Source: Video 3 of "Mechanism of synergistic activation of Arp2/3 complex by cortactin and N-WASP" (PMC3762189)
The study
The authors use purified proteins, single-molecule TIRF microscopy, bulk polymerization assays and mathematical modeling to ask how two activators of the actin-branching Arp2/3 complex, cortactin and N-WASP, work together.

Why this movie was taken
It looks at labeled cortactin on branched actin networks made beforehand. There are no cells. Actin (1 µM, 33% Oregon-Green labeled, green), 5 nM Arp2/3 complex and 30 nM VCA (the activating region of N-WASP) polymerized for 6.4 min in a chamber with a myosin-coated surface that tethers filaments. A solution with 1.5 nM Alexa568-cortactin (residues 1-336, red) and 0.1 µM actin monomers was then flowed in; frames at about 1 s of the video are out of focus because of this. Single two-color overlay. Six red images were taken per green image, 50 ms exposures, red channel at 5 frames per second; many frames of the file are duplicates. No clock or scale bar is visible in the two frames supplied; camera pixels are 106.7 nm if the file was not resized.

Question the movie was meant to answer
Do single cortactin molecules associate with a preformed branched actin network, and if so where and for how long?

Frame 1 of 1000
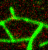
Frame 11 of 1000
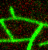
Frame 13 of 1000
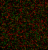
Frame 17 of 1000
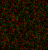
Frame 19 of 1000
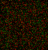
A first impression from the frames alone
Two free actin ends grow, then both shorten, possibly recording the real monomer exchange. The daughter lengthens by roughly 60% between frames 1 and 115, plateaus to about frame 200, then draws back. The unrelated lower-right filament does something similar: its end advances toward the bundle by about frames 86-172, then recedes until it almost leaves the field by frames 457-542. Shared timing argues against each end simply tilting in and out of the TIRF layer. If one file frame is 0.2 s, early daughter growth is about ten subunits per second, near what about 1 µM actin would support and too fast for 0.1 µM. Leftover monomer may therefore have persisted for 15-25 s, with effective exchange much later than the blackout. The first convincing cortactin spots also appear near that time, so early absence of binding may reflect slow delivery rather than slow association.

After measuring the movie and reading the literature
One actin branch outgrows the wash, then shrinks
After fluid with little free actin was flowed in, the one branch end that could be measured kept growing quickly for about 15 seconds, then shortened in steps and stopped; lingering old actin is the likely cause, and the movie does not show that labelled cortactin arrived late.

What is seen concerns one branch. Traced along its length it grows from 1.22 um before the flow to about 1.96 um by frames 101-150, turns near frame 107, and shortens to about 1.45 um by frame 480. The reader missed the ending: it then stays that length for 500 frames. The shortening is a loss, a pause, a second loss and a stall. Artificial dimming does not shorten the trace, and the far half-micron is as bright as the shaft while extended. Three of four network distances stay fixed, but the fourth shrinks along with the branch (r 0.80), so the network changed shape, and the tip at its longest lies close to the crop edge. These weaken the exact numbers more than the pattern.

The second end cannot be settled: it advances about 0.4 um by eye, touches the bundle, and later leaves the crop, but it swings and has no visible base. Nor does Figure 7A show shared growth: of three readable ends, one may advance by 51 s and two do not lengthen, although one branch later shortens from about 3.2 to 2.5 um.

The cause is inferred. Growth of 12-16 subunits per second is about 65-85% of one Video 5 filament in 1 uM actin on the same nominal clock, and Figure 8A shows growth still fast at 414-468 s. The supplied 0.1 uM would give almost none by the paper's rate constant. Old monomer lingering near the surface for about 15 s after a wicked wash is therefore the best account of this branch, about 70%. Absolute concentration cannot be read off, because both movies grow faster than that constant predicts. The later loss and pausing resemble published monomer washout; the stall could be a pause, a tether or balance near 0.1 uM.

The suggestion that cortactin looked absent early because it arrived late is not supported. Strong red spots beside the network are present from frame 33, at rates in frames 31-80 within the later range, against none in six pre-flow frames. Only ten lasting filament-bound events occur in the movie, so none in frames 31-86 is expected by chance. This does not measure the cortactin concentration reached.

The paper prints the shortening without remark in the passages read, and starts its affinity analysis at binding equilibrium. Known behaviour, one case; a dye in the wash and the uncropped field would test it.

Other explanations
1. Tip tilt or network shape change. For: tip swings; mother bows, r 0.80 with length. Against: full distal brightness, monotonic growth, three other distances stable. About 15%.
2. Bleaching shrinks the apparent end. Against: dimming test; length flat while fading continues. About 3%.
3. The flowed 0.1 uM actin drives growth. Against: near-zero net rate expected. Under 3%.
4. Growth stops by capping, an obstacle or the crop edge rather than monomer loss. For: tip nears the edge. Against: net shortening follows. About 7%.
5. Second loss (frames 400-446) is a small break. For: fitted slope -11 subunits/s is steeper than the published ~6. About 30% for that step only.
6. Final stall: a pause of the kind seen during washout, balance near 0.1 uM, or a myosin tether. Not separable. A cortactin spot near the tip lands at frame 487 and leaves at 633, after the second loss has ended, and length stays flat after it leaves, so it is not needed.

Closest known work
Nearest, opened by passages: PMC3181223 (Jegou 2011). Single filaments switched from growth to monomer-free flow in under 1 s shorten at about 1.5, accelerating to about 6 subunits/s, with pauses. Same: growth, turnover, loss, pause. Differs: fast clean exchange, no actin in the wash, unbranched. Left as new: only that in this wicked chamber one branch end kept growing about 15 s, a detail of the preparation. PMC3762189 (source), opened: same branch printed, length not analysed in the passages read. Abstracts only: PMC10692737, barbed-end loss without monomer; PMC6057921 and PMC11102864, junction binding and structure. Photo-induced pausing is recalled from memory; searches did not return it.

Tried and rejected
A straight-line base overstated peak length; replaced by a ridge path. A low spot threshold picked up noise; raised for a check. Automatic tracing of the lower-right end has a floor and jumps; checked by eye. Video 2 as a rate standard: caption rates look swapped and the trace jumps. Tip-edge width as a tilt test: truncated by the crop at the peak. The tip cortactin spot as the cause of the stall: it arrives after the loss ends and the length stays flat once it leaves.

